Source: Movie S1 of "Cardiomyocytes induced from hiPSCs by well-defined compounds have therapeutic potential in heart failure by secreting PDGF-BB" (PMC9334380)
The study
The authors differentiate human induced pluripotent stem cells (hiPSCs) into cardiomyocytes (hiPS-CMs) with a standard protocol (CHIR99021, then bFGF, then IWP2, then selection in glucose-free medium with lactate) or with the same protocol plus a defined saponin-based compound mix. They compare the two kinds of cells in culture and after transplantation into mice with heart failure.

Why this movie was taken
It records the standard-protocol culture, without the compound mix, on day 15 of differentiation; a companion movie records the compound-treated culture. The cells are seen in an inverted microscope by transmitted light, with no fluorescent marker. Single panel: a bright round field of view on black. The darker brown patches are not identified by any label. The hiPSC line is not stated for this movie (the main line used is UC, reprogrammed from urine cells). No clock or scale bar is printed; frame interval and magnification are not given. 371 frames.

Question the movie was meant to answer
What spontaneous contractile activity, if any, does the standard-protocol culture show, and how is it distributed across the field?

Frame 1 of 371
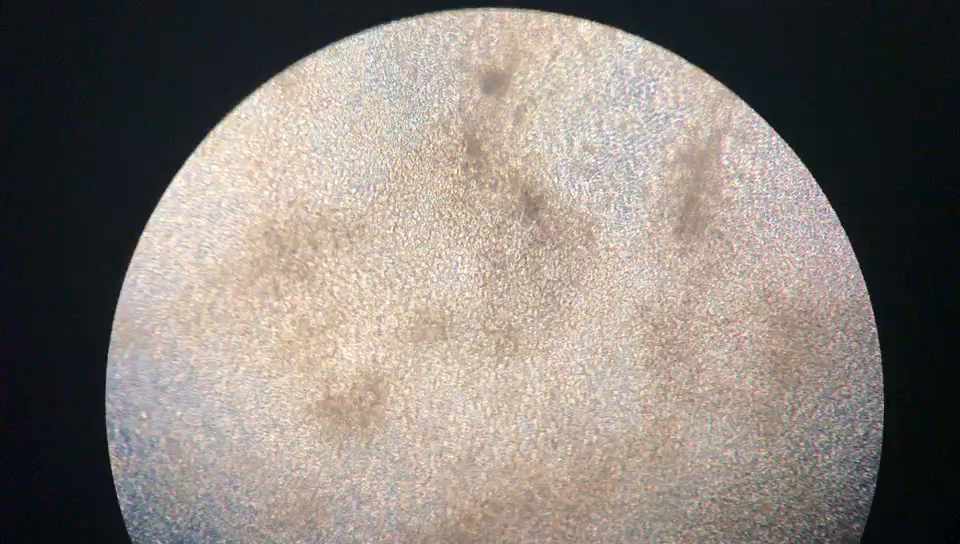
This culture is a sheet of human iPSC-derived cells on day 15, taken through the standard cardiac protocol. From other work, CHIR99021 inhibits GSK3 and switches on Wnt signalling to make mesoderm, and IWP2 then blocks Wnt secretion so that mesoderm turns cardiac. Glucose-free lactate medium favours cardiomyocytes, which can burn lactate, over most other cells. Young cardiomyocytes typically fire by themselves: each action potential lets calcium in through L-type channels, the sarcoplasmic reticulum adds more, and sarcomeres shorten. Gap junctions pass the excitation on, so well-coupled cells beat together, while non-cardiac cells or poor coupling can break the sheet into separate beating islands. The movie tests whether this culture beats, and whether as one sheet or in patches.

At this moment the cells form a nearly continuous, densely packed layer, seen as fine grain across the field with no obvious bare gaps. Several darker patches interrupt it and probably mark places where cells have piled up or condensed into thicker tissue that passes less light; they could be cardiomyocyte clusters, but without a marker non-cardiac cells or debris are possible too. One still frame cannot show contraction, so whether any region is beating remains open; repeated, reversible displacement of the tissue would show it.

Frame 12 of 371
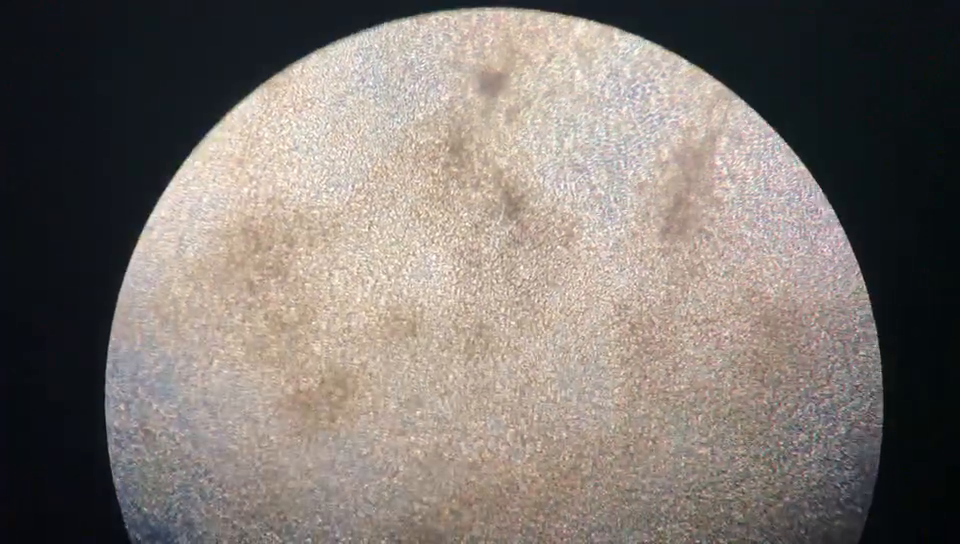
Part of the cell sheet is being pulled or is recoiling mechanically, the first sign of possible beating. The darker clusters on the left slide together toward the left edge, quickly at first and then more slowly, and have not returned by the end of the interval. The central clusters and the elongated one on the right move the same way but less far, while the small cluster at the top barely moves and the field edge stays fixed. This uneven displacement argues against simple stage drift or a rigid shift of the dish, and suggests that the tissue itself is straining, with cell adhesions carrying force across the layer.

Such strain is expected when calcium-activated sarcomeres shorten or let go, but I cannot tell which phase this is: the slowing could be late contraction or elastic recoil. Moving cells need not be contracting either, since passive neighbours can be dragged along. A return stroke and a repeat would establish a beat.

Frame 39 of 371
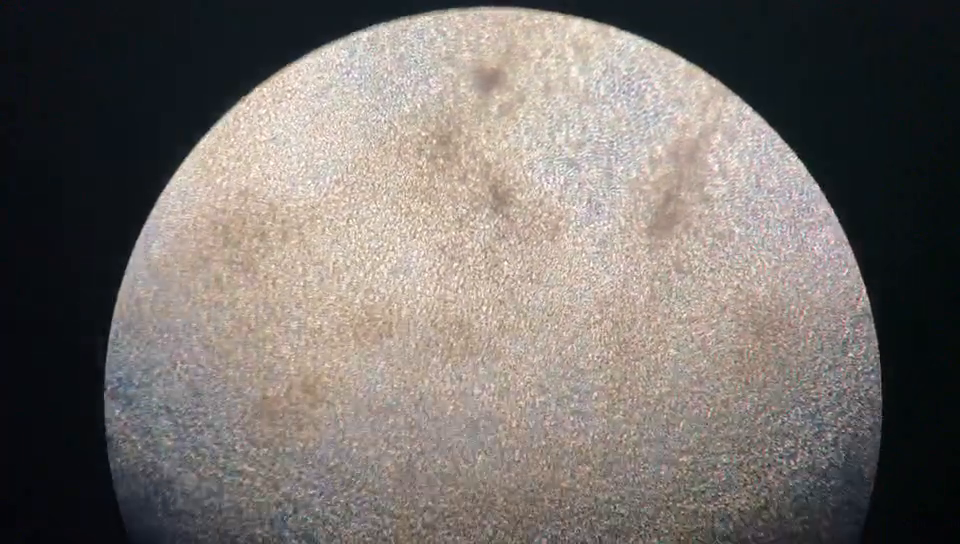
The sheet rests in place, then spreads out as it is drawn toward the left edge. The tissue hardly moves until about frame 22. The far-right tissue then starts first, near frame 24, and the lower-left clusters follow about five frames later but travel farthest. The central clusters and the elongated one follow less far and slightly upward, the lower tissue shifts downward as well as left, and the top cluster hardly moves. Cells in the lower two-thirds therefore end up farther apart, by roughly a tenth in area.

Lengthening tissue is either relaxing from an earlier shortening or being stretched by cardiomyocytes contracting outside the field. A simple tug from the left is unlikely, because tissue nearest the source should then move first.

The left clusters also look fainter and blurrier, perhaps through a change of focal plane, though refocusing or changed illumination could do this too.

The far right has just begun to drift back by frame 39, but the rest has not, so slow creep or handling combined with local strain remains possible.

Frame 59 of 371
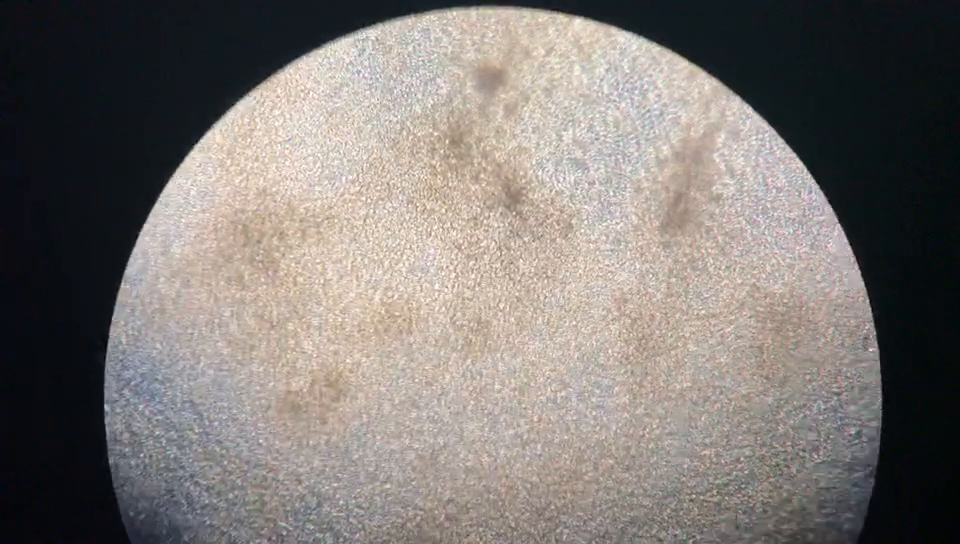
The sheet drifts back to the right, so the strain is reversible, and by frame 59 a new, faster pull has begun on the far right. From frame 39 the clusters return, quickly at first and almost stopping by frames 53–56, with the lower-left cluster covering most ground, the central and right ones less, and the top one hardly any. One-way creep, which I had left open, now looks unlikely.

This slowing return is what elastic recoil would give. The cells stay spread apart throughout, with the lower tissue still about 6–10% larger in area than at frames 12–22, so it is not a recovery of the earlier, more compact state. The simplest reading is that the sheet is slack and relaxed, calcium having been cleared by SERCA and the sodium-calcium exchanger.

From about frame 57 the tissue at the far right accelerates rightward while the lower-left cluster still creeps. Cardiomyocytes at or beyond the right edge have probably started to shorten and are pulling on relaxed neighbours. A regular repeat is still needed to establish a rhythm and exclude handling.

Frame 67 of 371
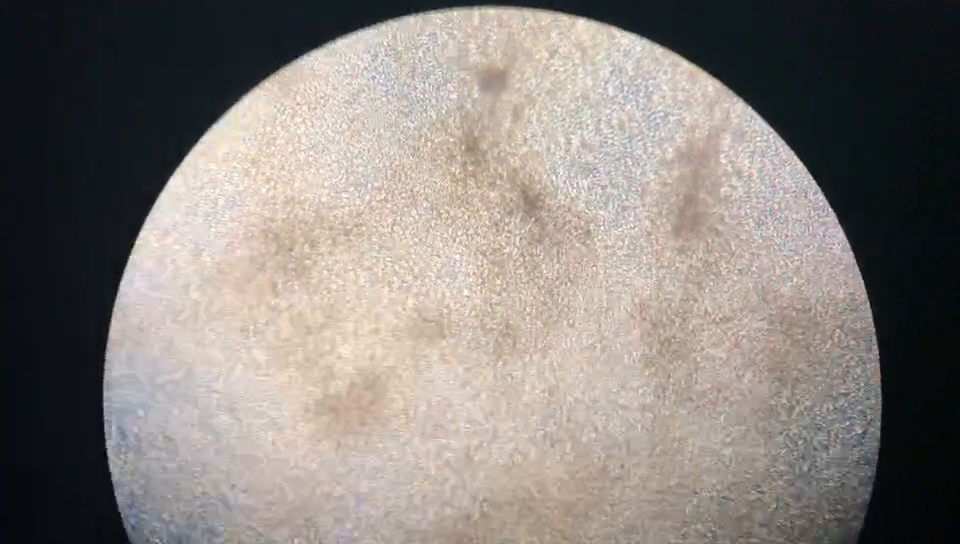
A front of shortening sweeps the sheet from right to left, the fastest event so far. The far-right tissue reaches its rightward limit by frames 62–63, when the lower-left cluster is only beginning to move fast; that cluster peaks in speed near frame 64 and reaches its own limit at frames 66–67, by which time the far right is already sliding back. The lower middle moves as far as the lower left, the centre about half as far, and the top barely.

The cells also draw closer together in the same order. Each part is briefly stretched further, then loses most of its 6–10% extra area within a few frames. That is expected when cardiomyocytes shorten after a calcium rise, with each still-relaxed stretch pulled by its contracting neighbour before its own turn. The shortening is quicker than the spreading at frames 25–39, which suggests active contraction here and relaxation there, although a whole sheet recoiling from an outside stretch is not excluded.

The cell grain blurs during the fast phase, probably motion smear with video compression. A regular rhythm is still unproven.

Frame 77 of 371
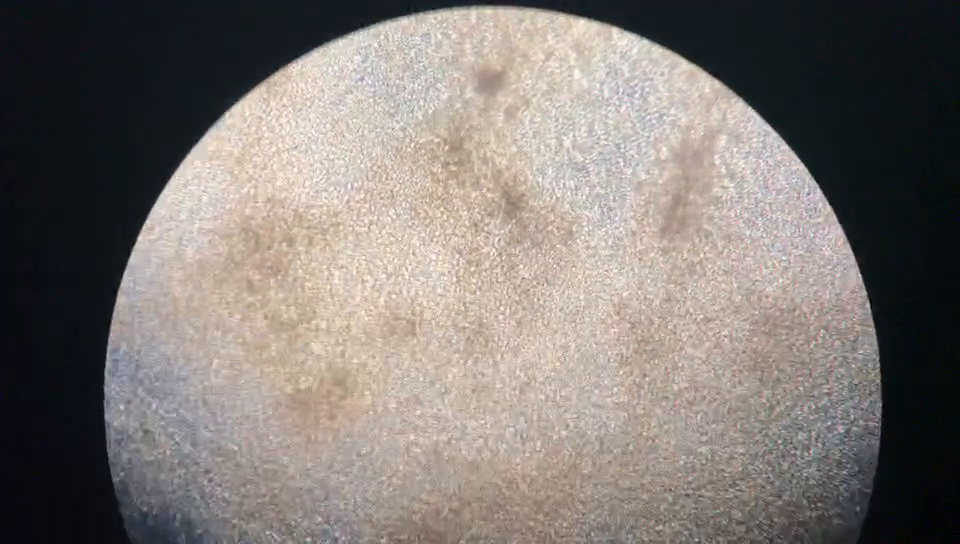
The sheet slides back toward the left edge but stays shortened, so this is probably a redistribution of tension rather than relaxation. The lower-left cluster moves quickly at first and slows progressively from about frame 72, ending close to the place it held at frames 12–22. The central clusters move rather less, the far-right tissue, which turned back earlier, covers less of its return here, and the top one barely moves. The opening frames showed the same decaying slide.

Through this slide the cells do not spread apart as they did at frames 25–39: the left keeps its compact spacing, and the right only gives back a small overshoot. The likely reason is that tissue on the left, and probably beyond it, has now contracted too, so the early pull from the right is balanced and the sheet settles between the two. In cardiomyocytes that would mean calcium still raised and cross-bridges attached across most of the layer, though neither is visible here.

Cell grain sharpens as motion slows, consistent with less smear. One such repeat suggests a beat but does not establish a rhythm.

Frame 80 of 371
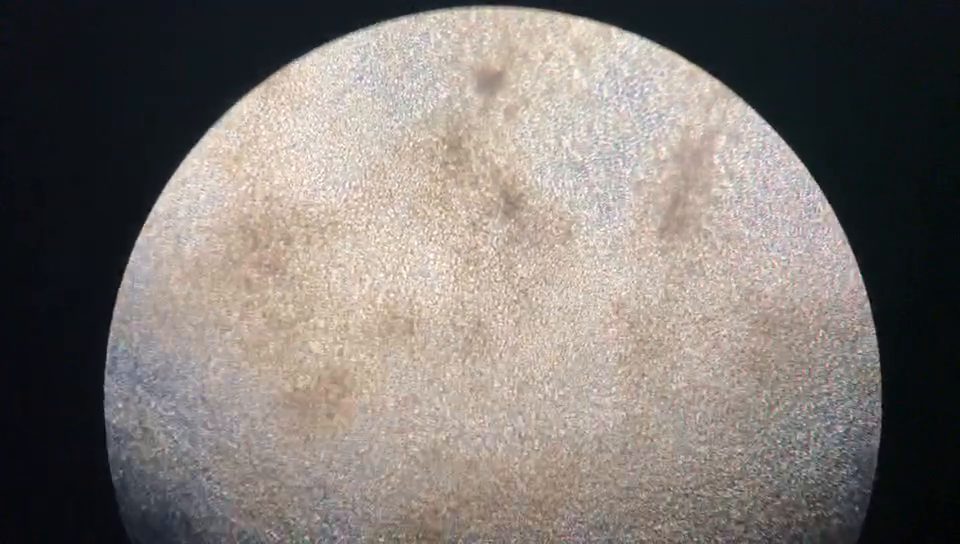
The sheet is almost still and compact, probably held near full contraction. The leftward slide that was slowing by frame 77 has nearly stopped: the lower-left cluster shifts only slightly, and the central, right and top clusters essentially keep their positions. The cells remain as close together as when the fast shortening ended.

Stillness alone cannot distinguish a contracted sheet from a relaxed one. The spacing favours contraction, because the sheet was clearly more spread out at frames 53–59, just before the fast shortening. If so, cardiomyocytes throughout the lower field are holding tension against one another, and the balance keeps the tissue in place. Three frames are too few to measure how long the hold lasts or whether the beat is regular.

The grain over the lower field regains detail only gradually as the motion dies away, so focus need not have changed.

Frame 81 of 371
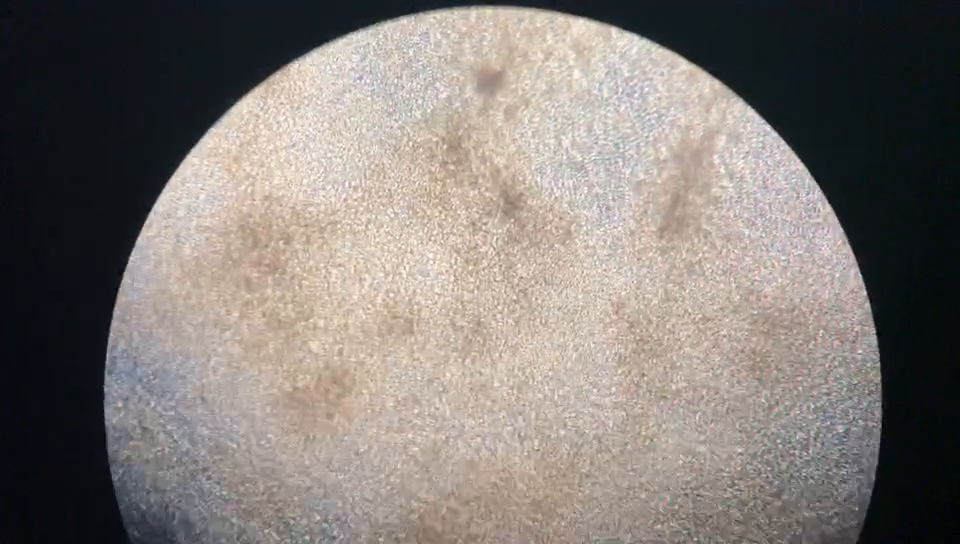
The whole sheet stays still in its compact state, with no new movement in this single frame. The top, central, elongated and lower-left clusters keep their positions, and so does the tissue toward the bottom and lower right, even though the cell grain there softens slightly. With no displacement, that softening is more likely video compression than motion smear.

The cardiomyocytes are therefore probably still held in contraction, each pulling against neighbours that are equally shortened. If this reading is right, the next event should be a spreading of the cells as they relax, not another shortening; a shortening from this state would count against it.

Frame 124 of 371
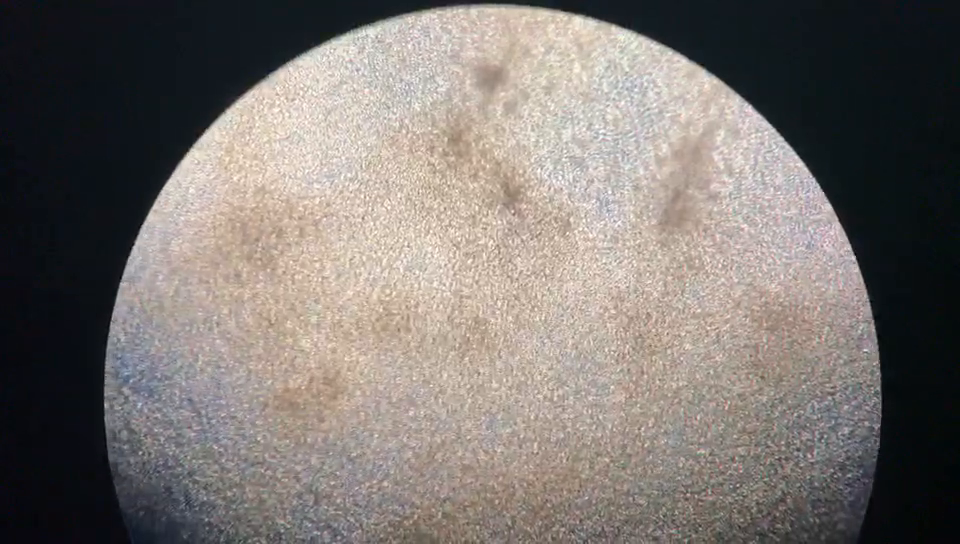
The sheet relaxes, lies slack and begins to be pulled again, now good evidence for a recurring spontaneous beat. It stays still to about frame 88. The far right then moves left first, the lower-left cluster follows by about frame 95 and is strongly displaced by frame 103, and the cells spread apart over the lower two-thirds, again by about a tenth in area. The tissue then drifts back; by frame 124 the lower-left cluster has recovered about three-quarters of its displacement while the cells stay spread.

The simplest account of the leftward stroke is relaxation travelling from right to left. As calcium is cleared on the right, softening tissue there is drawn toward the left, which is still contracted; once the left relaxes too, the sheet recoils. Contraction outside the field stretching passive tissue remains a weaker alternative.

The stroke at frames 25–39 looked the same about 66 frames earlier, so handling is unlikely. Top tissue again barely moves. By frame 124 the far right has started rightward, probably the next contraction arriving.

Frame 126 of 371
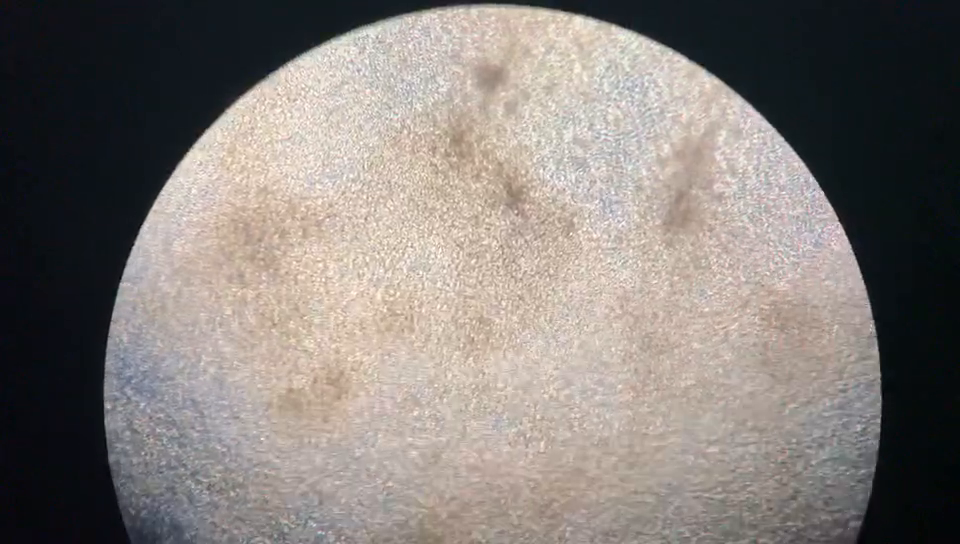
A new contraction is entering the field from the lower right. By frame 125 the far-right tissue is moving fast to the right and its cell grain smears into horizontal streaks, while the lower-left cluster only creeps. By frame 126 the smear reaches across the lower and middle sheet and the far-right cluster has moved several times farther than the lower-left one. The central and elongated clusters move much less, and the top one hardly at all. Unlike at frame 81, displacement accompanies the blur, so it is probably motion, softened further by compression.

The far right moved equally fast near frame 59, about 66 frames earlier, which supports a repeating beat. The right-to-left order again fits excitation passing through gap junctions, with tissue just ahead of the front tugged before it shortens. Two frames cannot separate those two contributions.

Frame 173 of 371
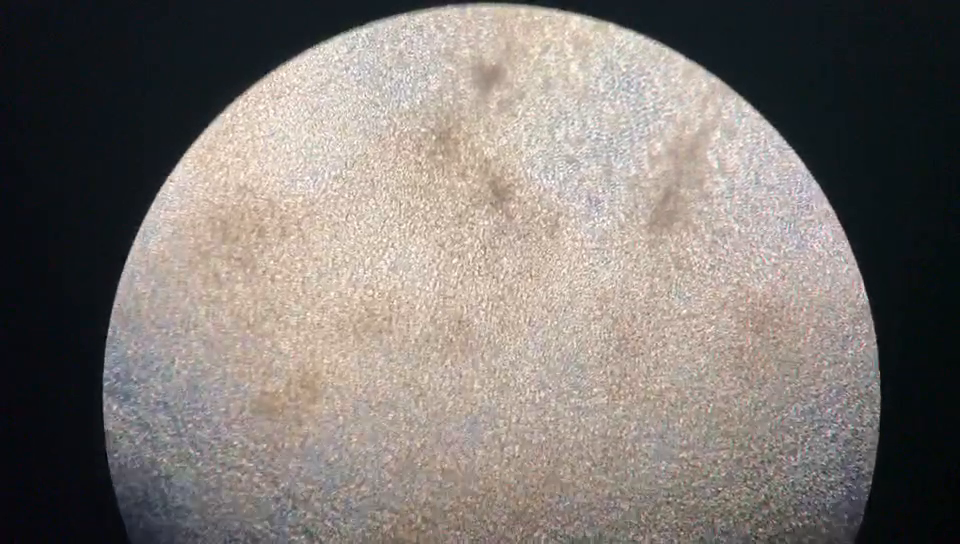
The sheet completes the contraction, holds it, then relaxes, another full cycle. The shortening front reaches the left by about frame 132 and carries the lower-left cluster to its rightward limit; the cluster slides most of the way back by frame 142 and the compact sheet stays nearly still to about frame 154. The cells then spread again, first on the far right near frame 156 and on the left near frame 161, and the lower-left cluster is at its leftward limit by frames 170–173. Over the cycle the central clusters travel about half as far, the faint right-hand cluster somewhat further than they do, the elongated one about a third, and the top one barely.

The leftward stroke has now come three times, about 66 frames apart, so the beat looks regular. Shortening and lengthening both cross the field from right to left in roughly five to six frames. One contraction wave followed by its own relaxation would therefore give both strokes, without two opposing pacemakers. In other hiPSC-derived sheets paced from one site, both waves also spread from that site [PMC7511828]. Outside contraction acting on passive tissue is still possible.

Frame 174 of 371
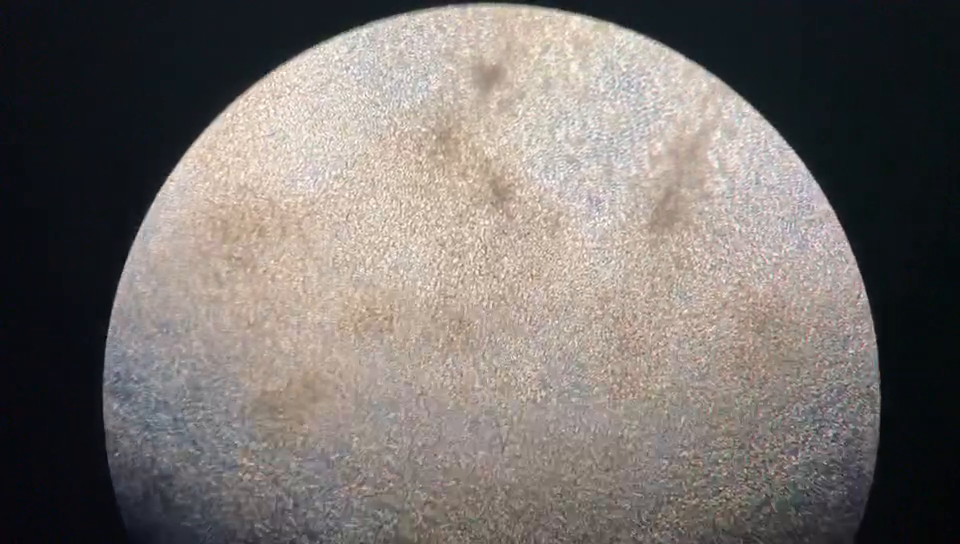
The left of the sheet is turning at its leftward limit, while the right is already drifting back. In this one frame the lower-left cluster shifts rightward by barely more than the flicker, and the far-right tissue continues a slow return that began several frames earlier; the top cluster holds its place. The cells remain spread apart, so the layer is probably relaxed, with calcium low and most cross-bridges detached, and is recoiling elastically as the last pull from the left dies away.

The cell grain softens abruptly, mainly around the lower-left cluster. Displacement is far too small to smear it, so video compression or a small focus shift is more likely than fresh contraction.

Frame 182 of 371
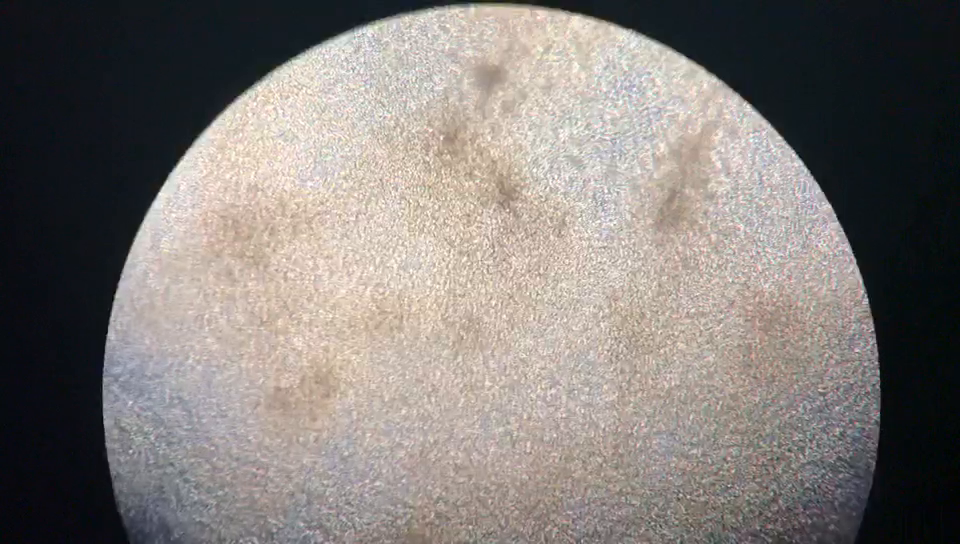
The relaxed sheet recoils slowly to the right. The lower-left cluster, which had just turned at frame 174, has recovered about half of its leftward displacement by frame 182. The central clusters follow by a smaller amount, the far-right tissue is almost back, and the top one moves very little. This gentle, slowing motion resembles the returns after frames 39 and 103 and lacks the sudden speed of the strokes at frames 57–67 and 122–133, so passive recoil fits better than a new contraction.

The cells stay nearly as far apart as at frame 174, so they are not shortening as they return. Probably the cardiomyocytes have cleared calcium into the sarcoplasmic reticulum and out of the cell, and stretched neighbours and matrix are drawing the slack layer back into balance.

The field also brightens and the grain sharpens near frame 181, more likely camera exposure and video refresh than a change in the tissue.

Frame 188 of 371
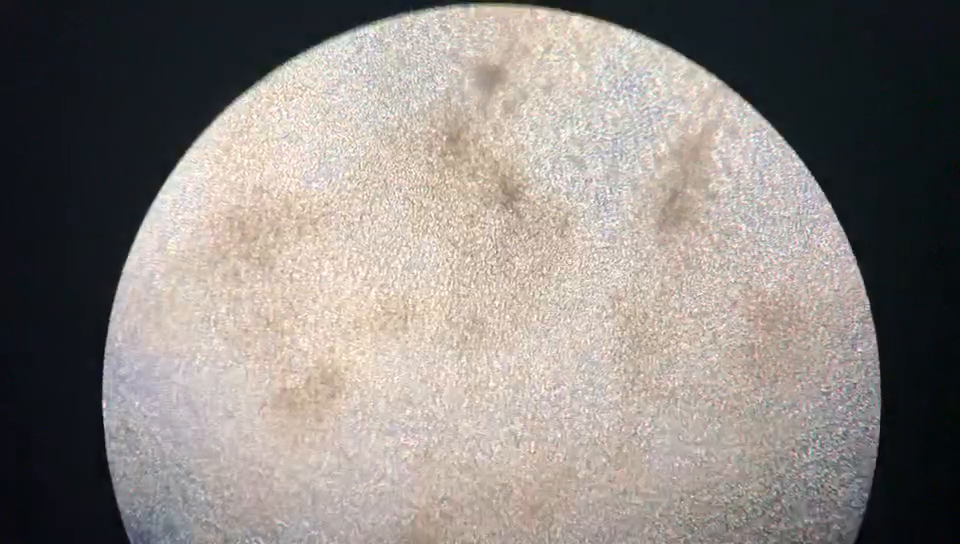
The sheet is at its slackest, and the next contraction may just be reaching its right edge. The lower-left cluster continues its drift to the right but slows, the central clusters follow slightly, and the top one hardly moves. The cells are still spread apart, as in the same part of earlier cycles, which fits relaxed cardiomyocytes with low calcium before the next action potential arrives.

The far-right tissue moves a little rightward by frame 188. That is the same small shift it showed near frame 122, about 66 frames earlier, just before the fast stroke. From frame 186 the cell grain along the lower middle and lower right also loses detail, but the tissue there has moved too little to smear it, and the lower field brightens, so exposure change and compression probably explain most of the blur. A fast rightward shift of the far right, followed a few frames later by the lower-left cluster, should come next.

